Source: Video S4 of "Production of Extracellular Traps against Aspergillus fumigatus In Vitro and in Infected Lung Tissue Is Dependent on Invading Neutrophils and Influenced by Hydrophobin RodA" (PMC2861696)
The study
The authors ask whether neutrophils release extracellular DNA traps in response to the fungus A. fumigatus, in culture and in the lungs of infected mice, and what influences this.

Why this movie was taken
It is part of the description of neutrophils in living slices of infected lung. A Lys-EGFP mouse, whose neutrophils are green, received swollen conidia (fungal spores) stained with calcofluor white into the trachea. About 7 h later it was killed, and the lung was filled with agarose, cut and imaged in warm (37°C) PBS by 2-photon microscopy at a fixed focal depth. Green: neutrophils (EGFP). Red: DNA (Sytox Orange), including nuclei of cells cut open during preparation. Blue: lung tissue (second harmonic signal from extracellular matrix) and calcofluor-stained fungal elements, recorded in the same channel. In a related figure, fine curved blue lines are identified as alveoli. Single panel; printed clock 0 to 18 min, up to 12 frames per minute; scale bar 50 µm.

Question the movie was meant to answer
How do the green cells behave over time in the infected lung slice?

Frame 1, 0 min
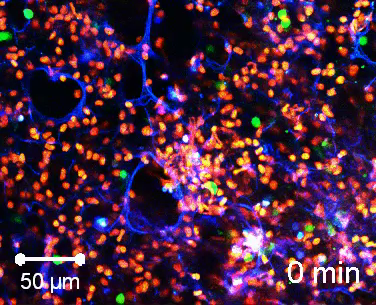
The lung's gas-exchange tissue is a foam of air sacs with thin, matrix-supported walls. When fungal spores reach these spaces, macrophages and epithelium normally call neutrophils out of the capillaries to crawl through the tissue, engulf the spores and attack fungus with oxidants and granule proteins. In culture, neutrophils can also expel chromatin as extracellular traps. The movie tests how neutrophils behave in such tissue about 7 h after conidia arrived.

Here the matrix signal outlines open airspaces, probably alveoli or small ducts. Compact bright spots in the same channel may be conidia, though the channel alone cannot separate them from matrix. A scattering of EGFP-bright neutrophils, roughly 7–8 µm across and mostly rounded, lies among the walls. Several lack Sytox signal, which suggests intact membranes, since the dye is generally kept out of living cells. Dimmer EGFP cells may lie out of focus or be macrophages, which can express this reporter weakly.

Sytox fills a great many compact nuclei, at least partly from cells opened by slicing. Beside the central airspace and in the close-up, DNA also forms strands and tangled clumps. These could be traps, but chromatin smeared by cutting could look alike. One frame cannot show whether the neutrophils are moving.

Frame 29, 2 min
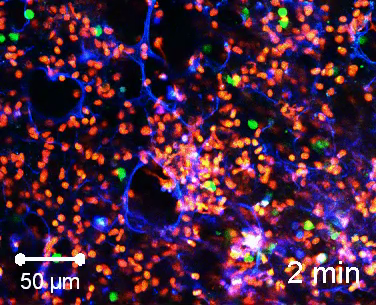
Some of the neutrophils are alive and crawling, while others barely move. Near the lower edge of the tissue, one EGFP cell advances by nearly its own diameter, about 6 µm. At the upper left margin, an elongated EGFP body resolves into two, probably neighbouring neutrophils moving apart. The surrounding Sytox-stained nuclei largely hold their positions, so these cells are moving on their own rather than being carried by the slice. Such crawling needs actin assembly at the front and myosin-driven contraction behind. Several other neutrophils stay rounded and nearly in place, perhaps engaged with spores, trapped or less activated.

Other EGFP cells appear beside the walls and among the nuclei, while one near the right-hand wall dims. They may be climbing or descending through the tissue, but fine matrix fibres and DNA strands along the airspaces also sharpen, so slight focal drift may contribute. That drift also means the clearer strands need not be newly released DNA.

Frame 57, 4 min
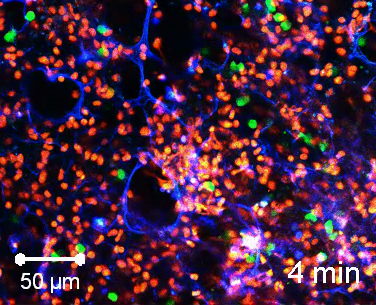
The neutrophils are searching the tissue individually, some actively crawling while near neighbours stay put. Below the curved alveolar wall, one neutrophil threads across a group of Sytox-stained nuclei and comes out on the far side about 12 µm away. Its overlap with DNA vanishes once it is past them, so overlap here means crossing another cell's nucleus, not dye entry.

Right of the central airspace, another EGFP cell rises into the focal plane over about a minute, beside a rounded neutrophil that keeps its place and nearly its brightness. The matrix and nuclei around them stay sharp, so this cell is moving in depth, which makes focal drift less likely to explain such appearances. Lower right, a neutrophil stretches, puts out a side extension and draws up again about 8 µm away, an average of roughly 4 µm/min. This extend-and-retract cycle fits actin-driven protrusion followed by rear contraction.

The upper-left pair comes back together, so its separation was brief. The DNA strands by the airspace hold their form, and no neutrophil visibly releases DNA.

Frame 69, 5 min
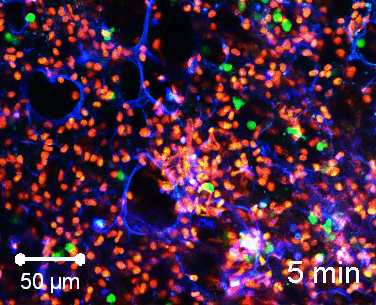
The fastest neutrophils cover about 8–12 µm in this minute, in different directions, while most hardly move. The share of moving cells is no higher than before, so the population has not sped up and no shared target is evident. Right of center, an elongated neutrophil pushes its front onto a Sytox-positive clump and then draws in its long tail, ending as a compact, lobed cell. That DNA was there before the cell arrived and its Sytox signal barely changes as the EGFP arrives over it, so the cell is crawling onto or over debris, perhaps from a dead cell, rather than releasing a trap or taking up dye.

Above it, the neutrophil that crossed the group of nuclei reaches a curved alveolar wall, which may offer an adhesive track. Its neighbor barely moves but sharpens from an oval into a triangle, a sign of active actin protrusion without net travel. The next cell stays round and nearly still, so motility differs even between close neighbors. The upper-left pair dims beside a steadily bright cell, probably by leaving the focal plane.

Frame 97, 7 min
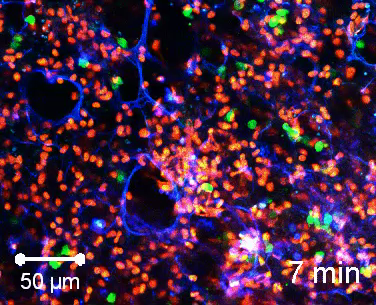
The motile neutrophils keep remodelling their shape and reversing direction, as if probing locally. The one on the Sytox-positive clump pulls off it, losing nearly all its DNA overlap while the clump stays behind, then stretches and crawls back over it. This makes dye entry into that cell unlikely and supports contact with debris already there. A dim EGFP strand briefly links it to its lower neighbour, either a trailing extension or a third cell just out of focus.

The formerly triangular neutrophil turns its protrusions into travel, narrowing and moving about 11 µm, while the round cell beside it remains still. Near the upper alveolar walls, two neutrophils advance by similar distances and brighten, probably entering the focal plane.

Two EGFP bodies, at lower right and upper left, now overlap strongly with the matrix/calcofluor signal. They may be neutrophils carrying or touching stained fungus, but overlap in depth could look the same. No neutrophil visibly expels DNA.

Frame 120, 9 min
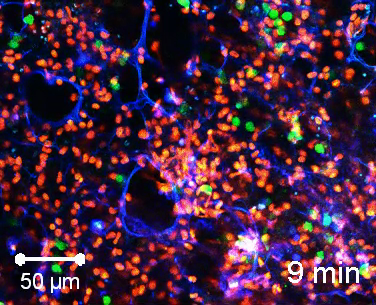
The neutrophils are rearranging into and out of close contact, and more of them are coming into view. The cluster near the upper margin loosens into several separate rounded cells, but it now holds more cells than before. One leaves its lower side toward an alveolar wall. Contacts are therefore brief, yet the group as a whole is growing, so a loose local gathering is possible. In damaged tissue elsewhere, neutrophils can switch from exploring to a directed swarm that packs into a dense cluster (PMC7372224); no such directed convergence is visible here. The lower-left pair spreads apart, and the formerly triangular neutrophil slides about 7 µm off an overlapping nucleus to settle beside its almost stationary round neighbor.

The cell on the Sytox-positive clump rounds up, then spreads along it with a fringed lower margin, probably actin-rich protrusions gripping or probing debris. Its DNA overlap grows while the clump's Sytox signal stays nearly the same, as expected for a cell spreading over existing DNA.

At lower right, a mobile neutrophil moves clear of the matrix/calcofluor-positive EGFP body, which stays put, perhaps a cell holding fungus. At upper left the EGFP signal fades while a diffuse matrix/calcofluor patch remains, favoring overlap over carried fungus there. Spots about 2.5 µm across, the size of conidia, have become visible at fixed places nearby.

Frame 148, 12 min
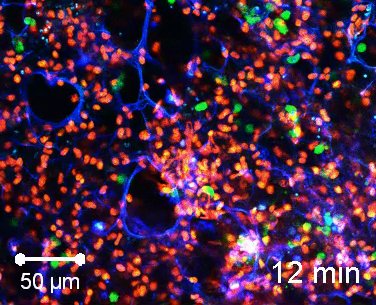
Individual neutrophils are still switching between crawling and staying put, and they move through the depth of the tissue as well as along it. Below the forked alveolar wall, a dim EGFP cell first brightens, then stretches, becomes wedge-shaped and crawls about 14 µm into the area right of the wall. Below the upper cluster, the neutrophil that left it dims among nuclei; an EGFP cell, probably the same one, then comes into view at the alveolar wall about 15–17 µm away. Two neighbours below the wedge-shaped cell's right side fade almost in place, one nearly completely. Nearby nuclei stay sharp and no Sytox signal replaces the fading EGFP, so these cells probably left the focal plane rather than lysed.

Two EGFP bodies now sit at opposite ends of the Sytox-positive clump, roughly 20 µm apart, and the upper one is largely clear of DNA. They are probably two neutrophils working around existing debris, though a single stretched cell remains possible.

At lower right, the EGFP body overlapping matrix/calcofluor signal loses its compact outline, perhaps a live cell reshaping around fungus or shifting in depth. DNA strands beside the central airspace persist, and no neutrophil visibly releases more.

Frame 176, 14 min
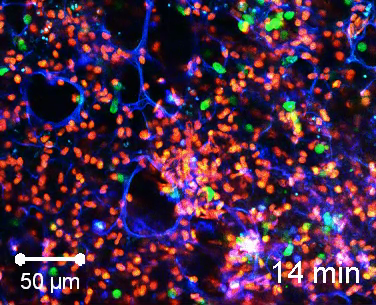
The neutrophils are still crawling one by one, and more come into view beside alveolar walls and around the upper cluster. At the curved wall above the central DNA strands, an EGFP cell that began as a dim smear over a nucleus brightens within about a minute, then elongates, ending about 10 µm away. Nearby nuclei stay sharp, so it probably climbed through the tissue. Left of the forked wall, another EGFP body extends downward beside the airspace, though two cells at different depths could look the same. At lower right, a further EGFP cell emerges next to the matrix and brightens over about a minute.

On the Sytox-positive clump, the upper neutrophil draws in its tail and rounds up clear of the DNA, strengthening the case for two cells. The lower one overlaps the DNA almost entirely, but the clump's Sytox signal hardly changes, so it has probably slid over debris; dye entry into this cell cannot be wholly excluded.

The upper cluster loosens, then partly regroups with newcomers at its edge, so individual contacts are temporary while the group grows. The body overlapping matrix/calcofluor signal stays put, and no neutrophil visibly releases DNA.

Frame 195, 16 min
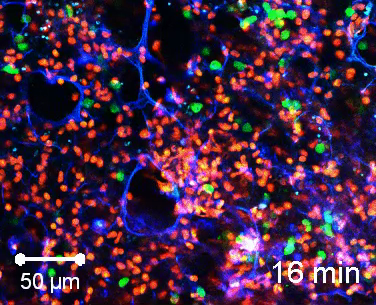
The neutrophils remain individually motile, cycling between extension and contraction, with no common heading. Near the lower edge, one crawls about 10 µm, while the cell right of the forked wall moves about 8 µm back toward it. Beside the central DNA, a curved neutrophil draws in its tail within about a minute and becomes compact, consistent with myosin-driven rear contraction. Another neutrophil, well to its right, stays round and nearly still throughout.

The upper neutrophil on the Sytox-positive clump spreads again with a lobed edge, probably actin protrusions, while EGFP overlap lower on the clump shrinks. That weakens membrane damage as the explanation and favors a cell sliding over debris. The elongated body left of the forked wall resolves into two, supporting separate cells.

In the upper cluster, neutrophils pack closer, but this could be another temporary contact. Fine DNA strands and airspace outlines change together late on, probably a slight focal shift; some EGFP appearances may share that cause. No neutrophil visibly expels DNA.

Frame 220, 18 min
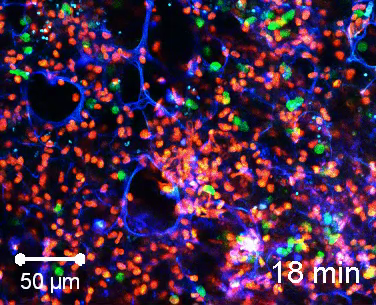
A neutrophil has caught a conidium-sized particle. At the left airspace, an elongated EGFP cell advances about 7–8 µm and its front reaches a compact matrix/calcofluor spot about 3 µm across, which had stayed in place until then. In the last minute the spot moves about 5 µm along with the cell's front and comes to lie against or within the EGFP outline. The spot is probably a calcofluor-stained conidium being pulled along or engulfed; one focal plane cannot show whether it is inside. A brief overlap in depth would not explain its shift.

Elsewhere the neutrophils keep crawling individually. Above this cell, a touching pair separates. The tight upper-margin cluster breaks into elongated cells with gaps between them, so the late packing was temporary, though more cells remain there than at the start. Right of the airspace, one EGFP cell dims while its lower neighbor sharpens, which suggests independent movement in depth, although slight focal drift remains possible.

At lower right, EGFP overlaps more with Sytox as neutrophils rearrange among nuclei. Crossing debris is likely, but membrane damage cannot be excluded. The matrix/calcofluor-positive body partly loses EGFP, leaving its signal behind, which weakens the idea of one cell holding fungus. Most rounded cells stay put, and DNA strands persist without visible release by any neutrophil.

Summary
Neutrophils respond to fungal spores in the lung by crawling among alveolar walls, using actin-driven protrusion in front and myosin-driven contraction behind. Here, about 7 h after conidia arrived, EGFP-bright neutrophils lay among many Sytox-stained nuclei. At first few moved; from 2 min on a changing minority crawled, the fastest covering about 12 µm in a minute, while near neighbours barely moved. From 5 to 12 min they stretched, retracted, reversed and crossed nuclei and DNA debris whose Sytox signal stayed nearly constant, and some probably climbed or sank through the tissue. The number of EGFP-bright cells in the plane rose steadily, roughly doubling by 18 min. The upper cluster grew from about two bright cells at 0 min to five or six by 9–14 min, and its contacts repeatedly formed and loosened; there was no shared heading. In the last minute one neutrophil reached a conidium-sized particle and carried or pushed it along. DNA strands beside the central airspace were present from the start and persisted. No neutrophil visibly expelled DNA.

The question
The movie answers this well for behaviour. Many EGFP-positive cells are alive and motile. They crawl individually in different directions, change shape, make temporary contacts, pass over DNA debris and become more numerous in the plane, while most at any moment stay nearly still. The 4, 9 and 14 min frames best show the shape changes and rearrangements beneath the curved alveolar wall, on the Sytox-positive clump and in the upper cluster. The 18 min frame shows a neutrophil holding a probable conidium. Whether cells were attracted to fungus, fully engulfed it or later made traps remains unclear: the blue channel mixes matrix with fungus, a single plane loses cells, and slow focal drift affects some appearances.

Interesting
1. EGFP-bright cells in the plane roughly double, while cells that stay put do not generally brighten. The nuclei stop changing appreciably after about 9 min, yet the count keeps rising, so drift alone is a poor explanation. Neutrophils may be moving toward the cut surface, fungus or the illuminated area. The increase is clear, its cause uncertain. Time-lapse z-stacks of infected and uninfected slices, with varied illumination, would test this.

2. One EGFP-bright cell stays beside the central DNA mass throughout, changing shape with little net travel. DNA or debris may hold it, or it may be feeding there. Confidence is fairly good that it is one cell, low on cause. DNase treatment and individual cell tracking would help.

3. Spots about 2.5 µm across, bright in the EGFP and matrix/calcofluor channels, brighten gradually from about 4 min, mostly at fixed places in several parts of the tissue. Their size fits conidia, and the description of a companion movie calls similar particles inside neutrophils engulfed conidia. Their steady brightening could instead come from slow focal change or from autofluorescence building up. One spot moves with a neutrophil at the end, so at least that one is a free particle. Confidence is moderate for that one as a conidium, low for the rest. Separately labelled conidia, unstained controls and z-stacks could decide.

